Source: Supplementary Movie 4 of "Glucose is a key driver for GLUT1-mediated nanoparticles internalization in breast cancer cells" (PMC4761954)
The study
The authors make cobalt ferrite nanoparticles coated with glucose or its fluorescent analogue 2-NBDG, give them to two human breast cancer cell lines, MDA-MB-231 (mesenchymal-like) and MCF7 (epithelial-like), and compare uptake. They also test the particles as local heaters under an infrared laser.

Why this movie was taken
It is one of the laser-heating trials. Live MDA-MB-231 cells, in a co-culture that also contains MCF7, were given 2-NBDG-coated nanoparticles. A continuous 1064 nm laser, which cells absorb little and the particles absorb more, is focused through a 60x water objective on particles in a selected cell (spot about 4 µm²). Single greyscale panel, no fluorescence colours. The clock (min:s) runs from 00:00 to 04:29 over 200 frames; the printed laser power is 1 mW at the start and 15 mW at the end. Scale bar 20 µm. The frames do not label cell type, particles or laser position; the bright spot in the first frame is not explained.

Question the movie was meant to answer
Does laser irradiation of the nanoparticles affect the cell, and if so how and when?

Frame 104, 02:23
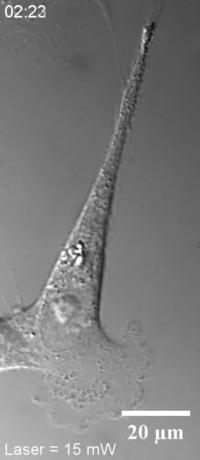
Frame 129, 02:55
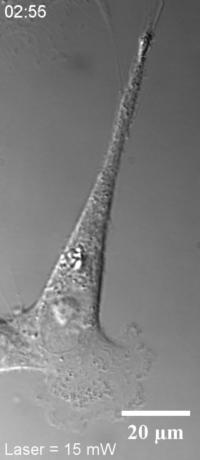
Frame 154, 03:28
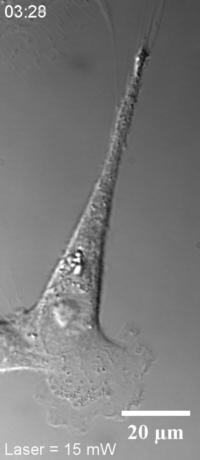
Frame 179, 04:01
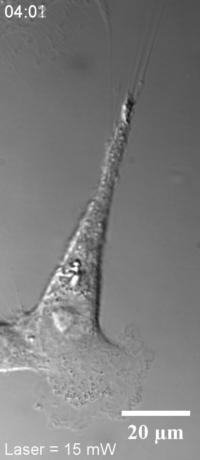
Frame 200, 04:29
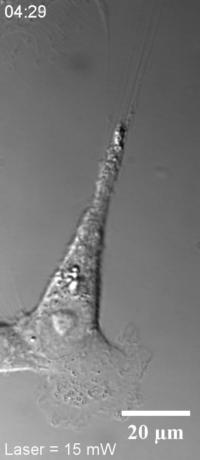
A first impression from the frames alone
A small round, vesicle-like feature becomes visible at the last-seen focus as the cargo moves away. During the second long 15 mW period the cluster creeps toward the nucleus. From about 03:28, and best around 03:36-03:51, a roundish feature roughly 1-2 µm across stands out in the cytoplasm the cluster has left. It lies within about 1 µm of where the focus was last seen at 02:17, and a bright grain remains near that place while neighbouring material moves toward the lamella. The notes do not mention it. A tightly focused 1064 nm beam can act as optical tweezers, so a vesicle or lipid droplet could be held there. A small heat-induced vacuole is another possibility, since another movie from the paper forms a cavity at 15 mW. It could also be an ordinary vesicle or chance texture. If it is truly fixed to the beam, it would be the only local laser effect here and would show where the hidden beam was. Confidence is moderate because the feature is low in contrast and the frames are blended.

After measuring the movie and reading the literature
Bright spot stays put near the laser focus
In one laser-heated cell, a micrometre-sized bright spot stays near where the laser was last seen while the cell pulls its cargo away, but the movie cannot tell a particle held by the beam from leftover laser light or heat-bent light.

What could not be tested comes first: no frame shows the laser off or moved after 02:20, and the focus is not recorded again. The cause is therefore open.

The cell is a spindle-shaped breast cancer cell whose long process retracts during heating, carrying a dense cargo cluster toward the nucleus. The first reader saw a round feature left near the last visible focus. There are two features. From frame 157 to 172 a ring-like patch about 1.2 µm across lies on the focus, but it is not fixed: it drifts about half as fast as the cluster. From frame 173 a compact bright grain remains 0.6-1 µm from the focus. It was the slowest of 32 tracked features in frames 177-192, moving 2.0 pixels against a median of 5.25.

Was it new at 03:28? Probably not. As the dark cap of the cluster crosses this place it brightens and darkens again, in both 15 mW periods. Among 1,275 points the largest such change was at this same camera position both times, although the whole field had been shifted about 10 pixels between periods. A bright residual is also found there in frames 106-170 and 176-199. So three of three intervals agree, in one cell. The caveats are real: both crossings involve the same cap, an off-focus region came close in the first period (42 against 46 grey), and an additive fit found nothing unusual in frames 40-82.

The spot thus seems tied to the beam or camera and not to the substrate. Leftover laser light or a thermal lens is my preferred reading, about 40%. A body held by the beam is next, about 30%; the grain's wander and changing brightness fit it, and holding lipid droplets inside cells at 1064 nm is known. Chance and cap rotation keep about 20%. None of four other laser movies shows a clear equivalent, though each is a weak test. A vacuole is unlikely; the cavity in Movie 7 is large and dark.

The source paper does not mention the spot in the passages read, and says an infrared filter was used. Its Fig. 7d puts the beam mark over the displaced cargo. If that mark is literal the beam had been moved, against my reading; if it is a label, late heating may have missed the main cargo. Neither is shown. Briefly switching off or moving the beam would decide between light and a held body.

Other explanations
Optically trapped vesicle, droplet or particle clump, about 30%. For: about 1 µm, near-immobile against 1.5-3 µm of flow, some wander; 1064 nm trapping of intracellular lipid droplets is established. Against: no release or follow test, no capture seen, 0 of 4 other movies; to explain the cap crossings it must have been there in both periods. 
Chance texture, cap rotation and frame blending, about 20%. For: one cell; both crossings are the same cap structure, starting each period at nearly the same place, so cap and position are partly confounded; some points brighten at nearly the same time and an off-focus region reached 42 grey in the first period; the patch drifts. Against: largest of 1,275 points at the same place twice, grain slowest of 32. 
Heat-made vacuole, about 4%: Movie 7 has a large dark cavity, but nothing grows here. 
Substrate anchor, about 6%: fits the grain alone, not a recurrence after a 10 px stage shift. 
Camera or optics mark: not excluded, because laser or cargo usually covers this position; coincidence with the focus makes it unlikely.

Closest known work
PMC8648767 (opened, passages), nearest: single lipid droplets held and moved inside living adipose cells by a 1064 nm trap, 60x water objective, spot about 1.3 µm. Same: wavelength, objective type, intracellular body. Differs: deliberate trapping, shown by moving the trap. 
PMC4976208 (opened, passages): lipid droplets of 400-760 nm trapped in COS1 cells with piconewton forces. Differs: calibrated motor-force assay. 
PMC5700206 (abstract only): 1064 nm trap heating of non-absorbing particles. 
PMC6481052 (abstract only): absorption makes stable trapping of superparamagnetic beads difficult in ordinary Gaussian beams, which counts against trapping particle-laden cargo. 
Left as new: only a possible unintended hold at the focus during nanoparticle heating, which is unproven.

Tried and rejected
Joint additive fit: maximum at (80, 247) for frames 106-171 and 174-200, but shading dominates frames 40-82, where the near-focus value (5.4) is ordinary. Power-step test: 10 mW frames are blended with unfiltered ones and frame 41 is blurred with a passing shadow. Ring matching in Movie 6 for filter leakage: profiles do not match. Back-tracking the patch: slow drift, not a fixed body. Substrate anchoring disfavoured by the stage shift.

